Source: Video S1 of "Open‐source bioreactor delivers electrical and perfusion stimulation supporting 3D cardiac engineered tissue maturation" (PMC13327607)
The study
The authors adapt a perfusion bioreactor to culture soft fibrin gels containing neonatal rat heart cells (8 mm wide, 2 mm thick when cast, punched with 0.5 mm channels). They compare static and perfused culture, each with or without electrical stimulation (ES), over 7 days.

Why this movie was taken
It is an example from the live video analysis of construct function. The label "Perfusion +ES" means medium flow at 0.3 mL/min plus 1 Hz, 2 ms pulses at about 3 V/cm, started on day 3 (day 4 in one legend). Constructs were moved to a 37°C microscope chamber for filming. The caption implies no external pacing in this clip. Greyscale microscope image, no fluorescent marker; 2× objective, taken at 33 fps; no clock or scale bar. Top: construct overview with a green box. Bottom: enlargement of the boxed edge, with coloured dots marking points used in point-to-point image analysis; the dots are not cells or stains.

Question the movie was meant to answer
What, if any, movement does the construct show over time, and how do the marked points behave?

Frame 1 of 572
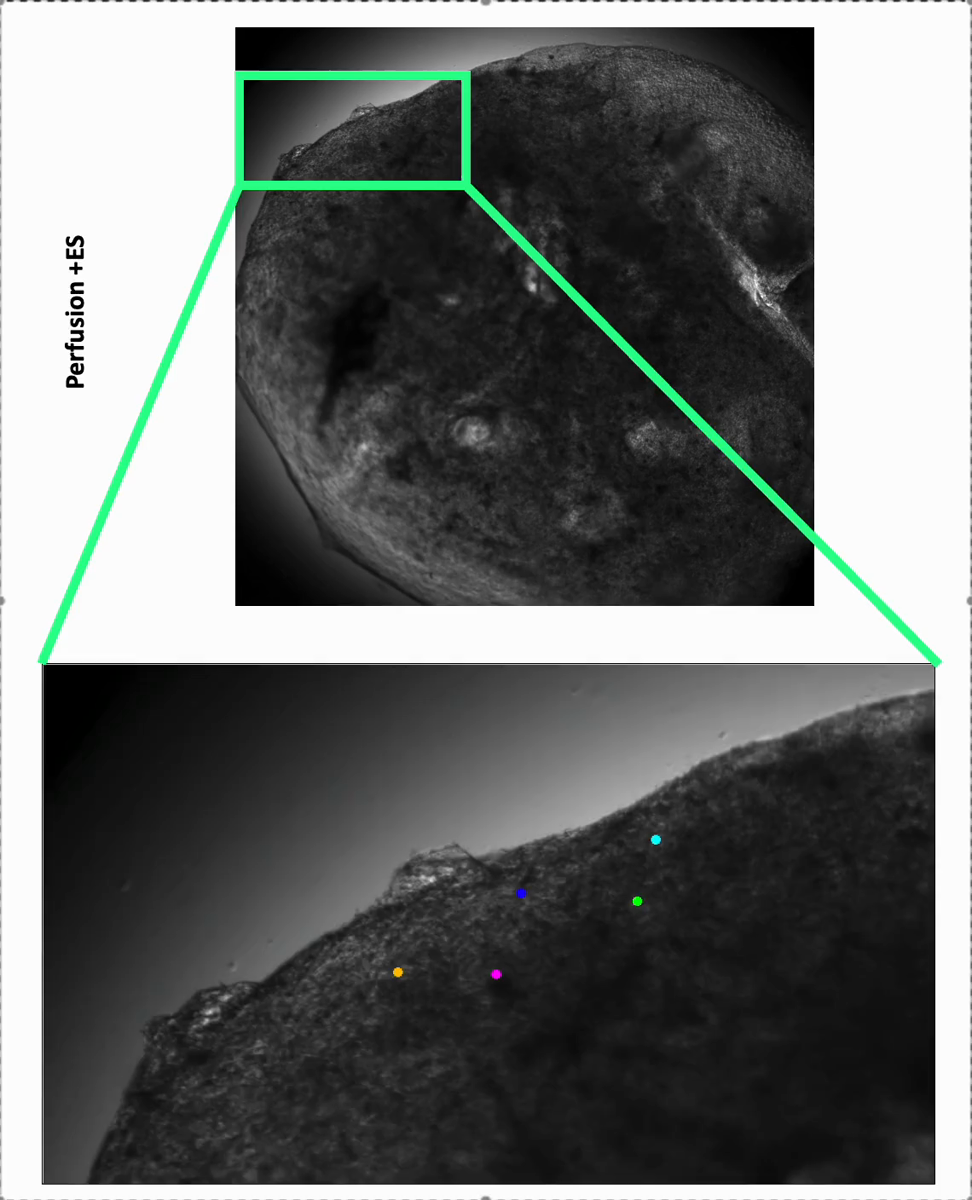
Neonatal rat heart cells have been cast in a soft fibrin gel, and the question is whether after culture they pull on it together. Such isolates usually contain cardiomyocytes, which contract, plus fibroblasts and other non-muscle cells, which remodel and compact fibrin. In a cardiomyocyte, depolarisation opens L-type calcium channels, the sarcoplasmic reticulum releases more calcium, and sarcomeres shorten. Gap junctions pass the excitation on, so a coupled tissue moves as one, while isolated clusters would twitch locally. Perfusion should supply oxygen to these demanding cells, and the 1 Hz pulses are meant to encourage coupling and alignment. With no pacing implied here, any regular beat would have to arise within the tissue, probably from spontaneously active immature myocytes.

The enlarged edge is a continuous rounded margin with a few loose tufts, probably fibrin and cells. The wider construct is less uniform: on the side away from the enlarged edge a pale fold or cleft cuts into it, which could interrupt how pull is transmitted. Its interior transmits little light, consistent with thick, cell-rich gel, though opacity cannot tell live muscle from other cells or debris. The scattered paler round patches are probably punched channels. Five tracked points sit just inside the rim, where texture is resolvable. One frame cannot show whether the tissue is relaxed, contracted or quiescent; these positions are the reference for any displacement.

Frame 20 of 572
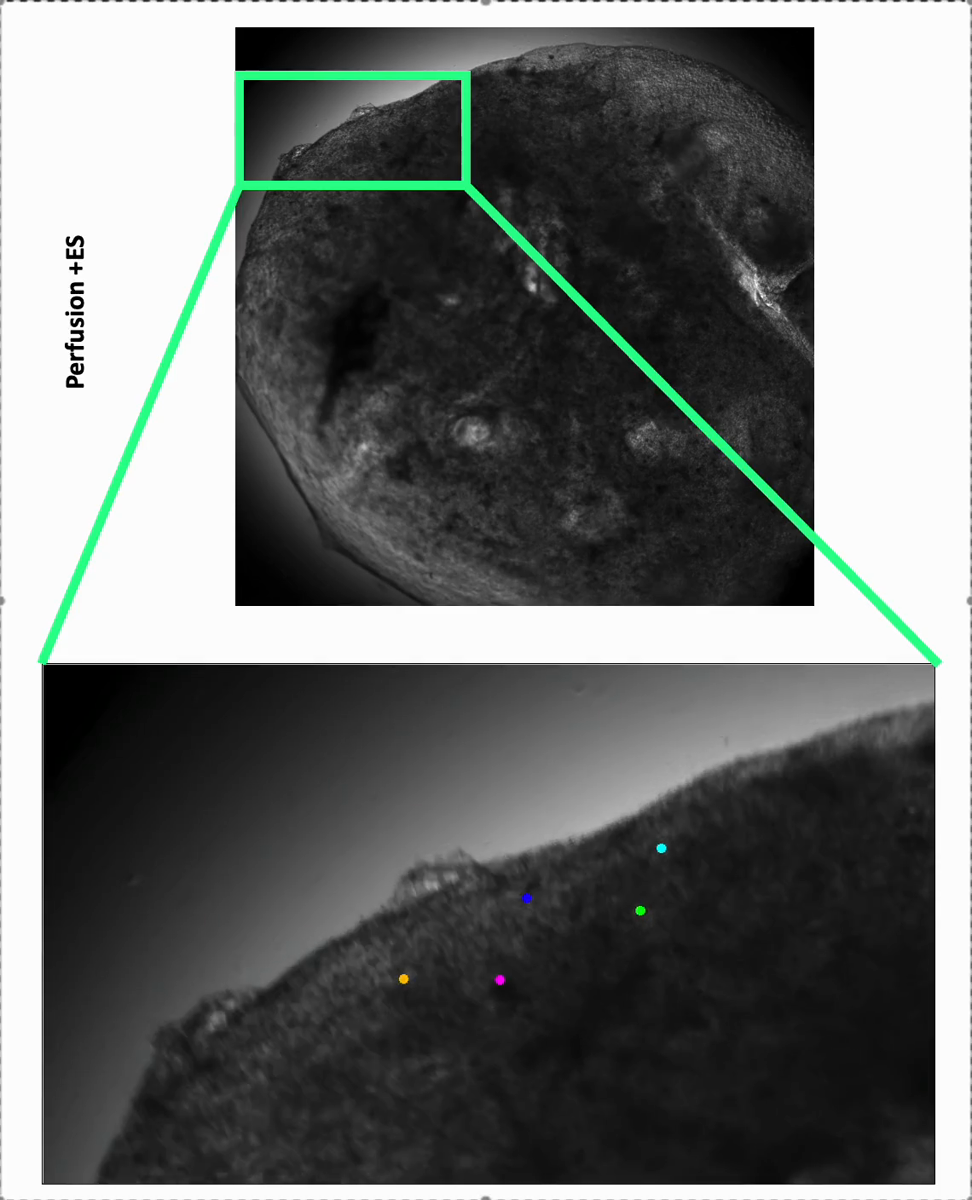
The tissue along this margin is at rest, then begins what is probably a spontaneous, coordinated contraction. Each recorded picture stays on screen for about five frames, so playback runs slow. Through frame 14 the clip steps through about three pictures in which the tissue holds still and only particles in the medium drift. The picture at frame 15 shows the first slight inward shift, and at frame 20 the rim and all five points jump toward the interior, with the texture smeared because it moved during the exposure. If successive pictures were taken at 33 fps, that jump took about 0.03 s.

Slow gel compaction by fibroblasts could not act this fast. Calcium-triggered sarcomere shortening could, and the shared direction fits gap-junction-coupled myocytes pulling through a compliant fibrin network. The rim moves more than twice as far as the deeper gel, so the tissue is deforming and a rigid jolt of the stage is unlikely, although passive tissue towed by a contracting region would look similar.

Particles just outside the rim also shift, perhaps carried by displaced fluid. Recoil to the starting position would separate a beat from a lasting shift. The overview shows no matching movement and is a still image.

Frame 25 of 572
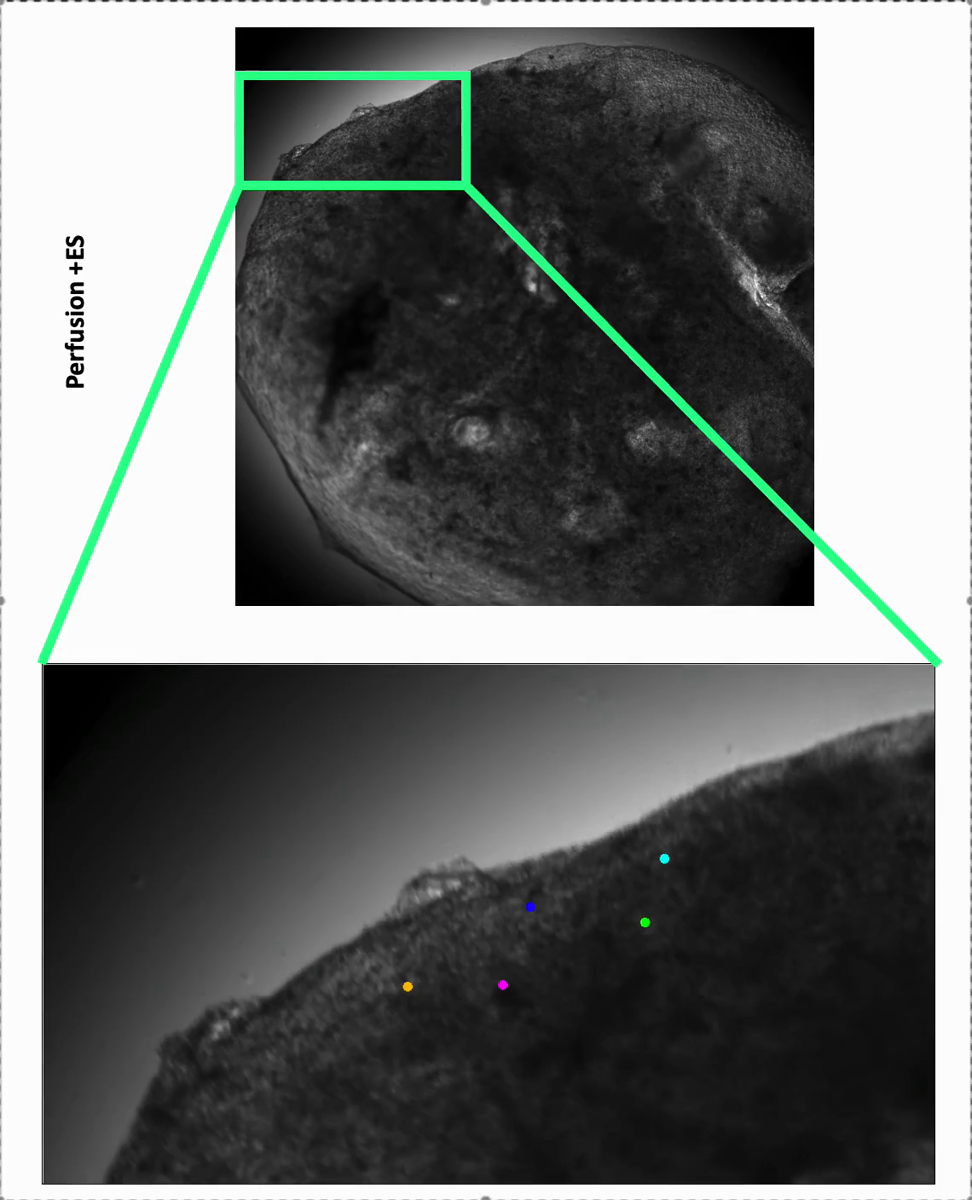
The contraction is still developing: the rim and all five points move further inward, and none has recoiled. Frame 25 is only the next recorded picture after frame 20, so this step represents about 0.03 s if the pictures were taken at 33 fps, and inward travel so far is about 0.1 s. That is an ordinary speed for rat myocardium and gives no reason to suppose an unusually slow calcium transient. The step is about as large as the one before, so shortening is near its fastest, with calcium high and crossbridges cycling against the fibrin.

The margin is deforming as well as shifting. The tissue near the rim travels about one and a half times as far as the gel deepest in the view, so the rim is closing on the interior. The marked points exaggerate this, with the two farthest along the rim moving about twice as far as the deepest one, because they do not follow the texture perfectly. A stage jolt would move every part equally, so the uneven motion weakens that explanation.

Medium particles move similarly, probably dragged by fluid, so recoil remains the needed test. Which myocytes are pulling is unresolved.

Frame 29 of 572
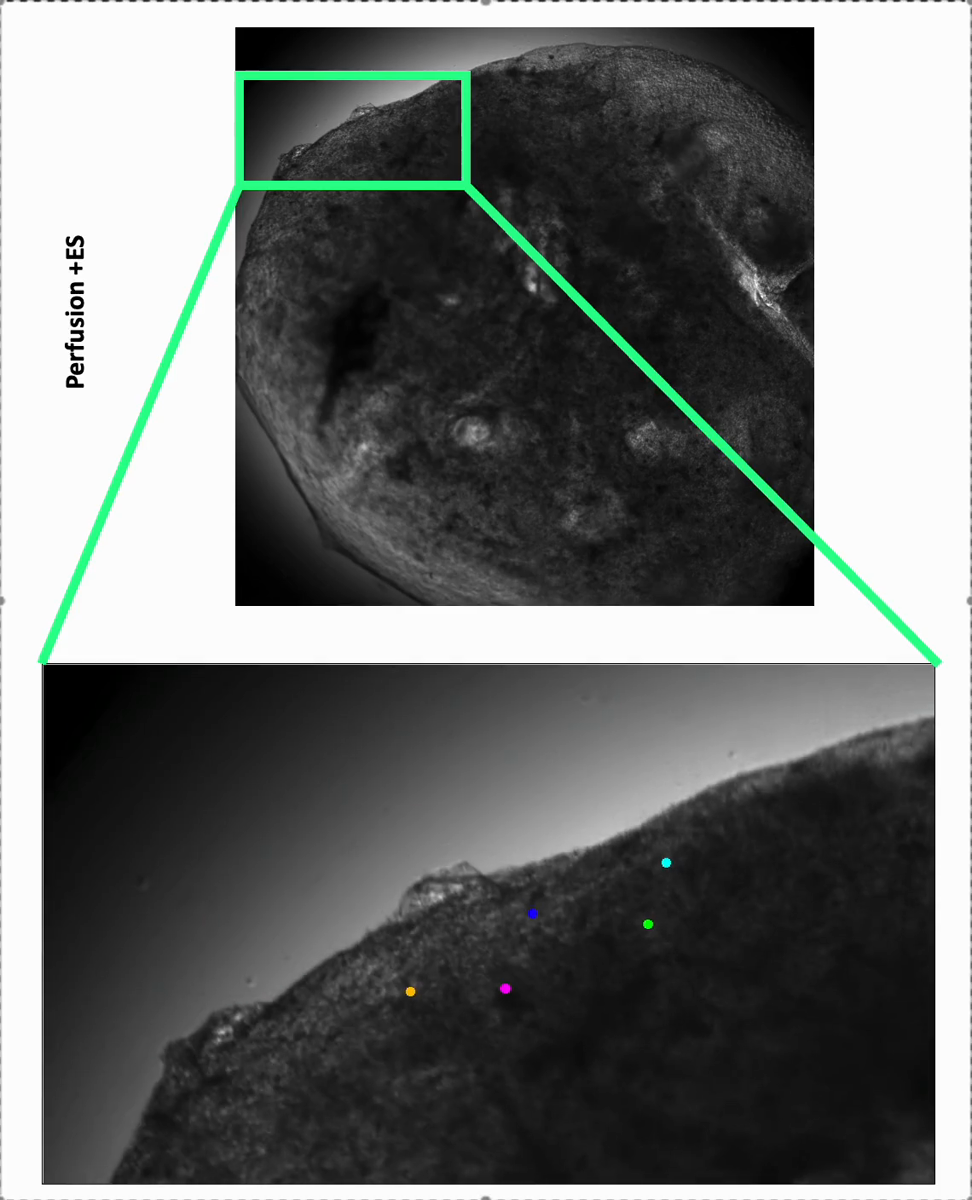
The contraction has not peaked yet: in this next recorded picture the rim and all five points move further inward, with no recoil. The step is only about half the size of the previous one, so shortening is slowing as crossbridge force comes into balance with the strained fibrin. If pictures follow one another at 33 fps, inward travel has lasted a little over 0.1 s, so the calcium transient need only be of ordinary length.

The tissue deforms in two ways. Since rest, the rim has moved more than twice as far as the deepest gel in view, so the layer beneath it is compressed. The margin is also gathering along its length, because its far side moves obliquely toward the middle while the other side moves almost straight inward. This convergence is what a contracting disc would produce, and a simple shift of the construct would not, but it cannot show whether local myocytes are shortening or deeper ones are towing the gel. The extra few per cent by which paired points approach in this step is not matched by the texture around them.

Particles in the medium, even well away from the rim, move about as far, probably with dragged fluid. Relaxation remains the decisive test.

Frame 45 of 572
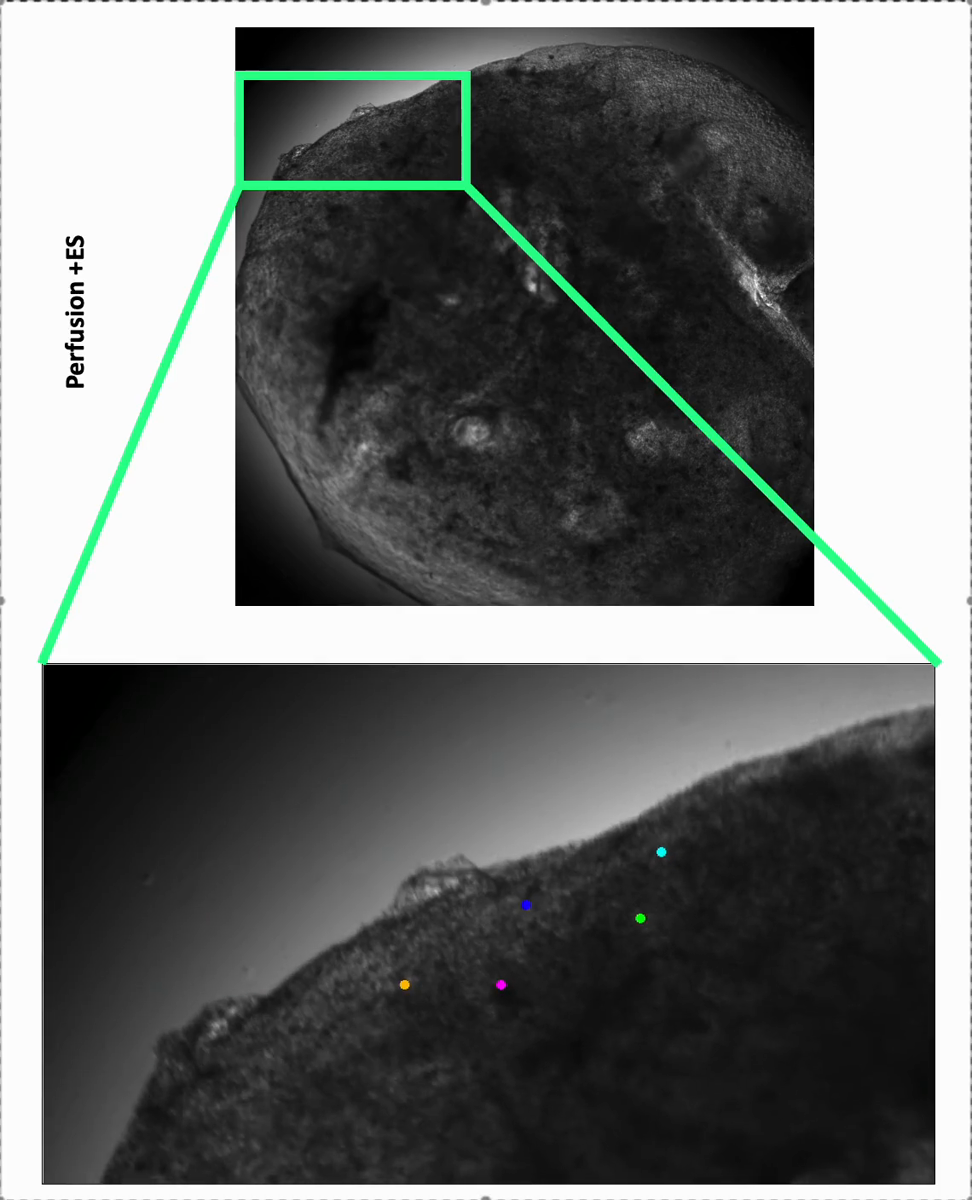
The tissue has begun to relax, so the inward pull was a reversible twitch rather than a one-way shift. The margin advances slightly further to its maximum in the picture shown at frames 34–39, starts back in the next one at frame 40, then recoils faster by frame 45. Calcium is probably being returned to the sarcoplasmic reticulum by SERCA and expelled by sodium–calcium exchange. Crossbridges then detach, letting the stretched fibrin spring back.

Near-rim tissue separates again from the gel beneath it, by roughly 2–3% around the paired points, reversing the earlier depth compression; the points themselves spread more than this because they slip against the texture. Particles beside the rim travel outward with it, whereas more distant ones barely move or go another way. That weakens whole-field drift and fits fluid displaced by the tissue.

Shortening took about five picture intervals from onset to peak, or roughly 0.15 s if the pictures were taken at 33 fps. Rat engineered heart tissue held between flexible posts and treated with adrenaline needs about 0.07 s from 20% to peak (PMC4160570), so this is somewhat slower but of the same order. Recoil is still under way, and rhythm requires a second beat.

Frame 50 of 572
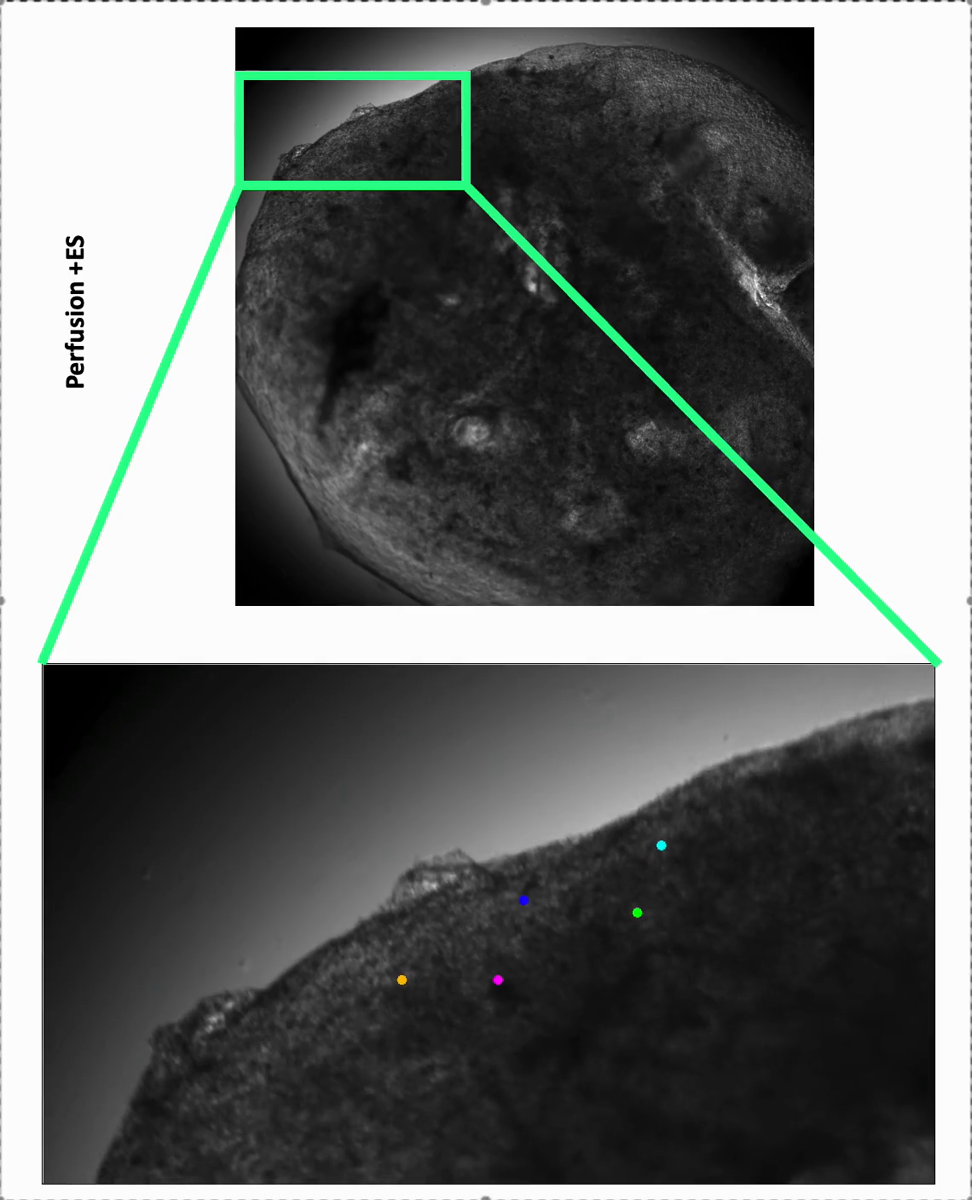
The tissue is still relaxing: in this next recorded picture the rim and all five points move further outward together, with no sign of renewed shortening. Calcium is probably still being cleared. As crossbridge tension falls, fibrin and other elastic elements stretched or compressed by the twitch can push the margin back. The recoil is near its fastest here, yet each outward step is smaller than the largest inward steps of the contraction. Slower relaxation than shortening is expected of heart muscle, because calcium removal and elastic rebound are slower than calcium release.

The five points travel similar distances, but the rim still moves about one and a half times as far as the deepest gel in view. The compressed layer beneath the margin is therefore re-expanding, and the movement is not a simple shared shift. Much of this margin may still be riding on relaxation elsewhere, so its motion does not show that myocytes beside each point are active.

Particles in the medium also move outward, those near the rim about as far as the tissue and a more distant one somewhat less, as fluid pushed by the returning margin would do. A second contraction is still needed to establish rhythm.

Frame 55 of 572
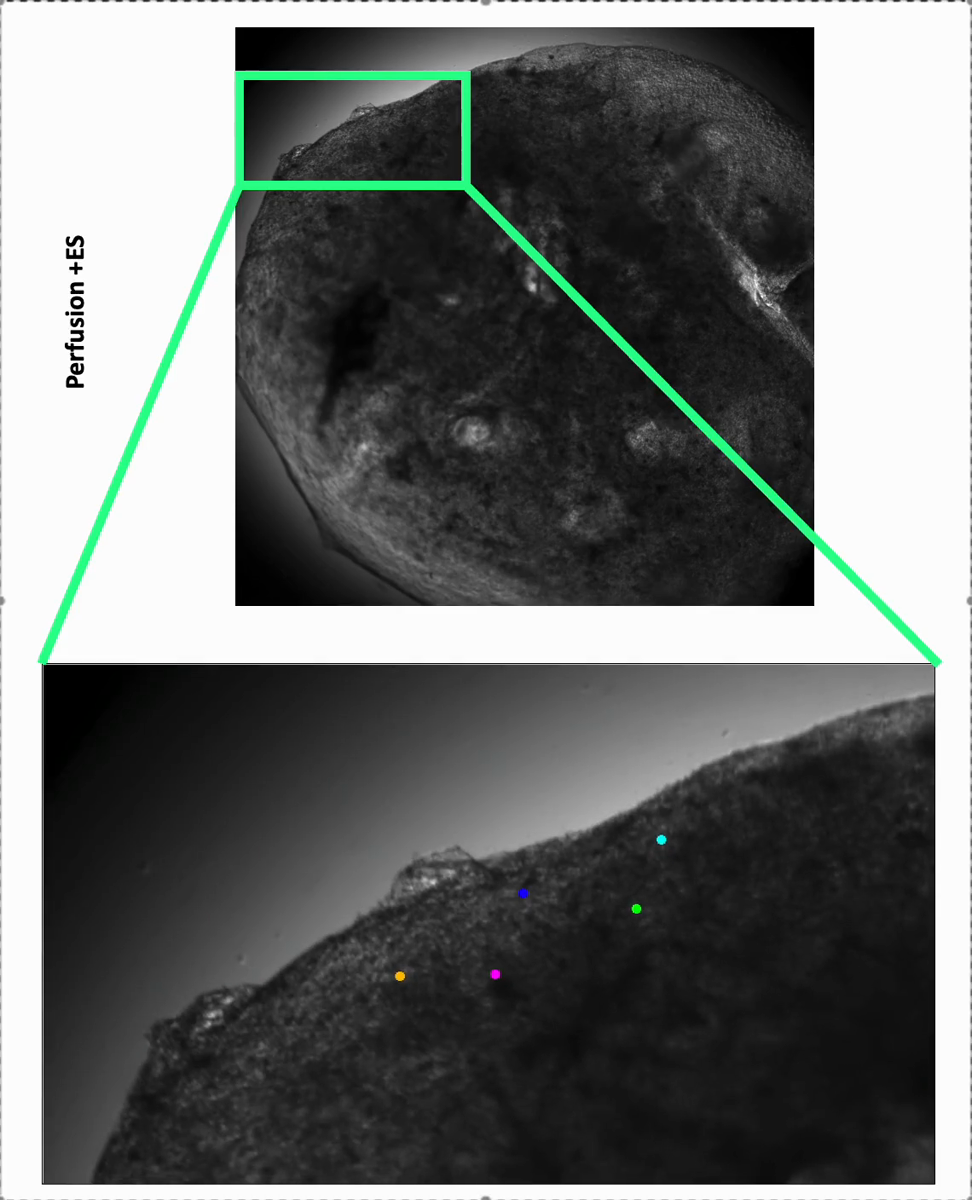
The tissue is still relaxing, and more slowly: by frame 55 the rim and all five points lie further outward, but the step is about two-thirds of the previous one. No second contraction has started. Falling crossbridge tension and elastic rebound of the fibrin remain the likely drivers, with SERCA and sodium–calcium exchange probably still lowering calcium.

The recoil seems to pause until frame 54 only because one picture is held. Counted in pictures, relaxation has taken about four intervals since the peak and the margin has lost about four-fifths of its displacement. At 33 fps that would be roughly 0.12 s, close to the 0.09 s from peak to 20% reported for post-mounted rat engineered heart tissue (PMC4160570). The gel evidently returns quickly, so viscous drag in the fibrin is not holding the muscle contracted for long.

The rim still moves a little more than the deepest gel. Particles far from the rim now travel at least as far as the tissue. Fluid set moving by the recoil could coast on in this way, but a small whole-field component cannot be excluded. Rhythm remains unproven.

